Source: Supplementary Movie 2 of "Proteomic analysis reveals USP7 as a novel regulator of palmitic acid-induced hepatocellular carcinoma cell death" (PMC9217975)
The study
The authors expose HepG2, a human hepatocellular carcinoma cell line, to the saturated fatty acid palmitic acid (PA), as a model of excess lipid in liver cells, and use proteomics, biochemistry and imaging to test what it does to the cells.

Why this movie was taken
It is the PA-treated condition of a live-imaging experiment on cell division; another movie shows the control vehicle. Cells transiently express H2B-mCherry (red), which labels the chromosomes, so not every cell need be red; the grey image is bright-field. Cells were held in 400 nM nocodazole for 16 h to enrich for prometaphase, washed twice, then placed in medium with 0.5 mM PA and filmed on a confocal microscope (63x oil lens, 37 °C, 5% CO2). Single panel. The methods give about 5 min between frames; the printed clock (h:min:s) runs from 0 to 05:46:14 over 60 frames, about 5.9 min per frame on average. Scale bar 25 µm.

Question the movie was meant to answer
In PA, how do the chromosomes of a mitotic cell behave over time, and how long does mitosis last?

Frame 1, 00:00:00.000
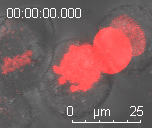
These HepG2 cells are recovering from a mitotic block. Nocodazole kept tubulin from polymerising, so cells entered mitosis with condensed chromosomes but no working spindle, and unattached kinetochores kept the spindle checkpoint active, which holds back APC/C-Cdc20 and so preserves cyclin B and sister cohesion. After washout, microtubules normally regrow within minutes, capture kinetochores and bring the chromosomes to a metaphase plate; once all are attached, the checkpoint is satisfied, sisters separate and the cell divides. The experiment asks whether cells in palmitic acid can complete this sequence, and how long they take.

The central cell is rounded and its H2B-mCherry chromatin forms a ragged mass with blunt projections and no smooth nuclear rim, as expected of condensed, unaligned chromosomes in prometaphase; the saturated signal hides individual chromosomes. Next to it, two smooth oval H2B bodies look like interphase nuclei, the brighter one overlapping the mitotic chromatin in projection, and their unequal brightness probably reflects uneven transient expression. The weakly expressing neighbour on the other side already holds its chromosomes in a compact bar about 12 µm long, resembling a metaphase plate seen edge-on. That suggests its spindle has re-formed, although one frame cannot show whether the alignment is stable or anaphase will follow.

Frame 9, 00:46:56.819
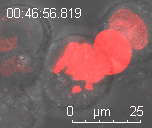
The neighbouring cell has left mitosis while the central cell has not. The neighbour's metaphase plate was still a single mass, though broader, at 6 min and had split into two by 12 min; the two masses lay roughly 11 µm apart by 18 min, confirming the earlier metaphase reading. Its checkpoint was therefore satisfied, and APC/C-Cdc20 presumably released separase to cut cohesin. The sister sets then became broader and fainter, consistent with decondensation in telophase, although a shift out of focus could also dim them. Nocodazole was thus washed out well enough for a working spindle, and PA did not prevent anaphase in a cell already aligned at the start.

The central cell remains rounded after 47 min, its H2B mass still irregular and its projections shifting. By 18 min a small clump had separated from the main mass, and clumps still lie outside it now. These are probably unaligned chromosomes pulled about by microtubules; poorly attached kinetochores would keep the checkpoint on. Whether PA causes this failure, or a slow recovery from nocodazole, cannot be judged from this cell alone.

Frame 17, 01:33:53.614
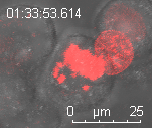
The central cell is still held in mitosis at 94 min, but its spindle now seems to be gathering most of the chromosomes. Their H2B mass has changed from a broad, ragged clump to a thicker-than-normal slanted bar, roughly 16 by 9–10 µm, suggesting a partial metaphase plate. The interphase nuclei have dimmed too, so bleaching or focal drift probably exaggerates the narrowing by shrinking the saturated area.

Alignment is incomplete. A projection at one end of the bar lengthened, separated at about 70 min, briefly reconnected by a thin strand near 88 min, and is now broken into clumps. The two clumps seen earlier elsewhere became one, by merging, rejoining or leaving focus. All the stragglers lie on the same side of the bar, so they may be chromosomes held near one spindle pole that have not congressed. Even a few unattached kinetochores could sustain the checkpoint, which would explain the absence of anaphase and the persistent rounding. The neighbour's daughters have faded further, which adds little.

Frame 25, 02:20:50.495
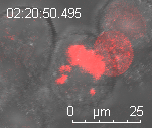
The central cell is still held before anaphase at 141 min after filming began. Most of its chromosomes remain in the plate, which has kept its slant and bar shape for 47 min, while a minority fail to join it. A plate this stable suggests the spindle can balance forces on the chromosomes it has captured, so the defect now looks more like incomplete congression than absence of a spindle.

The stragglers are moved around but not recovered. The group beside one end of the plate repeatedly splits and regroups, and is now two clumps. The lone clump stays apart, its gap from the plate slightly wider. One small fragment close to the plate faded by about 117 min, so it may have been incorporated or left the focal plane. The two groups lie about 12 µm apart, weakening the idea of tight clustering at one pole; they could flank it or reflect an extra pole. Their kinetochores probably sustain the checkpoint, though no checkpoint marker is shown.

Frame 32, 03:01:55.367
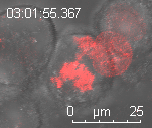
The central cell has entered anaphase without first aligning all its chromosomes. Its plate was still intact at 164 min, loosened and developed gaps by 170 min, and split into two H2B masses by 176 min, now about 12 µm apart. This abrupt separation suggests that APC/C-Cdc20 became active and separase cut cohesin, although cohesion fatigue after a long arrest could also contribute.

The stragglers never visibly reached the plate. The lower sister set moved toward them, absorbed or covered the lone clump, and now curves around a probable spindle pole with the other group still beside it. Both groups thus probably flanked one pole, making an extra pole less likely. If they carried unseparated sisters, that daughter may inherit extra chromosomes.

The earlier idea that they sustained the checkpoint now needs qualifying: their attachments may have silenced it, or it weakened. Chromatin trailing from the other set may be lagging or bridging. No clear cleavage furrow is visible yet.

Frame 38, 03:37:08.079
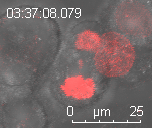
The central cell is moving from anaphase into early telophase, with one piece of chromatin left behind. Its sister sets have moved from about 12 to 17 µm apart and the cell body has lengthened, most likely through spindle elongation (anaphase B).

The lower set drew in the remaining stragglers: their gap closed gradually, and the C-shaped mass became one compact body. Stragglers beside a pole would be expected to join that pole's nucleus, so this strengthens the idea of unequal inheritance. The lower mass is now larger and brighter, although focus could contribute and H2B signal here does not measure chromosome number. The upper set has rounded up and looks smoother, perhaps as its nuclear envelope begins to re-form.

The trailing chromatin lost its visible link to the upper set by about 194 min, leaving a fragment between the sets that neither recovered. A merotelically attached lagging chromosome or a broken bridge could explain it, and it could become a micronucleus. No furrow is clear yet.

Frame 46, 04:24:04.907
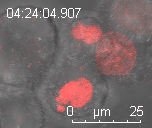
The central cell's daughters are moving through telophase: both are beginning to rebuild misshapen nuclei, and cytokinesis has started. The two chromatin sets moved from about 17 to 21 µm apart within about 18 min and then nearly stopped, as expected when spindle elongation ends. By about 250 min the cell body had a clear waist between the sets, probably an actomyosin furrow pinching in. No boundary yet crosses the whole cell, so division is not complete. The lower mass has swollen into a smoother oval, suggesting decondensation and a re-forming nuclear envelope, though no envelope marker is shown.

The lower set's compact body has opened again: a bud appeared at its outer side by 235 min, and by 241 min a clump about 2–3 µm across lay almost detached there, where it remains. It may be one of the former polar stragglers and could form a micronucleus. The upper set became two-lobed and stayed so, perhaps because its chromosomes are being enclosed unevenly.

The fragment between the sets broke into two faint pieces that are moving apart. The larger now lies only 2–3 µm from the upper set, while the smaller stays about 7 µm away on the lower set's side, as if a bridge snapped or two late sisters were pulled toward opposite daughters.

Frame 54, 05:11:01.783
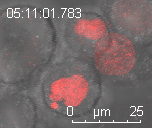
The central cell now appears to be completing cytokinesis, giving two daughters with abnormal nuclei. A thin boundary crossed the waist between the chromatin sets from about 270 min and has sharpened since; by 311 min the lower daughter has a nearly continuous round outline about 22 µm across, with a smaller outline around the upper one. An actomyosin ring has probably closed most of the bridge, but this plane cannot show whether abscission has occurred.

The lower nucleus has broadened and its saturated H2B signal has become grainier, consistent with decondensation, though bleaching may contribute. It has not rounded up: a cleft now sets off a side lobe, and the detached clump has persisted for about 70 min, strengthening the micronucleus interpretation. The upper nucleus has also broadened, softening its two-lobed shape. The two remnants of the central fragment lie on opposite sides of the new boundary, the larger close beside the upper nucleus and the smaller inside the lower daughter, so each daughter seems to have kept part of the trailing chromatin. Thus the delayed mitosis ended in division. The unequal nuclei suggest aneuploidy but do not prove it, because the daughters' cell bodies look unequal too.

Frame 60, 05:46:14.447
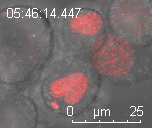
The two daughters are now settling into early G1-like nuclei, and the segregation errors are staying with them. The upper nucleus has smoothed from two lobes into a nearly regular oval, so its earlier shape was probably a passing stage of nuclear reassembly. The lower nucleus has smoother edges and a more even, grainy H2B signal, as expected of decondensation, but it keeps its deep cleft.

The detached clump now has a clear gap from the lower nucleus and has stayed apart for about 105 min, so it is very probably a micronucleus. It remains compact and bright while the main nuclei look grainier, perhaps because it is decondensing less. The remnants of the central fragment are very faint but persist, one travelling with the upper nucleus and one staying in the lower daughter; neither has visibly merged with a nucleus, so they could be further small micronuclei.

Both daughters remain rounded, and abscission is still unproven. This cell spent at least 164 min before anaphase after filming began, but blaming PA for the delay or errors requires the vehicle control and more cells.

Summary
After nocodazole washout, microtubules must regrow, capture kinetochores and align the chromosomes before APC/C-Cdc20 triggers sister separation. A neighbouring cell, already holding a metaphase-like plate at 0 min, was in anaphase by 12 min, so a working spindle could form in PA. The central cell started with scattered condensed chromosomes. It built a partial plate by 94 min, but clumps stayed outside, probably flanking one spindle pole. The plate held until 164 min, loosened by 170 min and split by 176 min without visibly recovering the stragglers. The sister sets moved from about 12 to 21 µm apart, leaving a fragment between them, while the lower set drew in stragglers. A clump budded from that set at 235–241 min, and the fragment split into two faint pieces that ended in opposite daughters. The cell body was pinched between the sets by about 250 min, nuclei were re-forming by 264 min, and a boundary crossed the waist from about 270 min. By 346 min the cell had become two daughters: one with a fairly regular nucleus, the other with a larger, cleft nucleus and a probable micronucleus. Abscission remains unproven.

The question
Partly. Chromosome behaviour is clear in one PA-treated cell: prolonged incomplete alignment (0 and 94 min), anaphase with stragglers and trailing chromatin (182 min), then unequal, misshapen nuclei and a detached clump (264 and 346 min). Anaphase began 164–176 min after filming started, and daughter nuclei re-formed over roughly the next 90–170 min. Total mitotic duration cannot be measured, because the cell entered mitosis before filming, at an unknown point in or before the nocodazole block, and the delay between washout and filming is not given. In the vehicle movie, a cell with a plate and no visible stragglers at 0 min split between 22 and 27 min and was cleaved into two rounded daughters by 38 min, within about 16 min of its last plate. The central PA cell took about 75–85 min from anaphase to a clear waist, so its exit was slow as well as its alignment. Another PA movie shows a cell with chromosomes still outside its main mass after several hours, whereas the PA neighbour's prompt anaphase shows that delay was not universal. These few cells also began at different stages, so attributing delay or errors to PA needs counts from many cells.

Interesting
1. The central cell entered anaphase with polar stragglers. Their attachments may have silenced the checkpoint, as reported for misaligned chromosomes with both kinetochores tied to one pole (PMC10082326), or it may have been extinguished after a long delay, as happens with chromosomes trapped in endomembranes (PMC9066052); cohesion fatigue could also contribute (PMC3149067). I am confident about the stragglers, not the mechanism. Imaging Mad2, cyclin B1, kinetochores and endoplasmic reticulum, with separase inhibition, would separate these explanations.

2. The probable micronucleus lies on the side where stragglers persisted, and its daughter has the larger nucleus, suggesting both sisters of some chromosomes went to one cell. In other human cells, misaligned chromosomes are the errors most likely to form micronuclei (PMC10082326). The detached clump is very clear; its origin and the aneuploidy are moderately likely, since that daughter's cell body is also larger and one plane may cut the nuclei unequally. Centromere labelling, lamin B1 staining and chromosome FISH in both daughters would test this.

3. Two cells in the same field recovered very differently. The late cell may have begun less aligned, or differed in ploidy or PA uptake; its much higher H2B-mCherry expression or light sensitivity could also matter, although the vehicle cell that divided promptly was also brightly labelled. This is a guess from a few cells. Tracking many cells by starting stage and H2B level, with vehicle controls and endogenously tagged H2B, would test it.

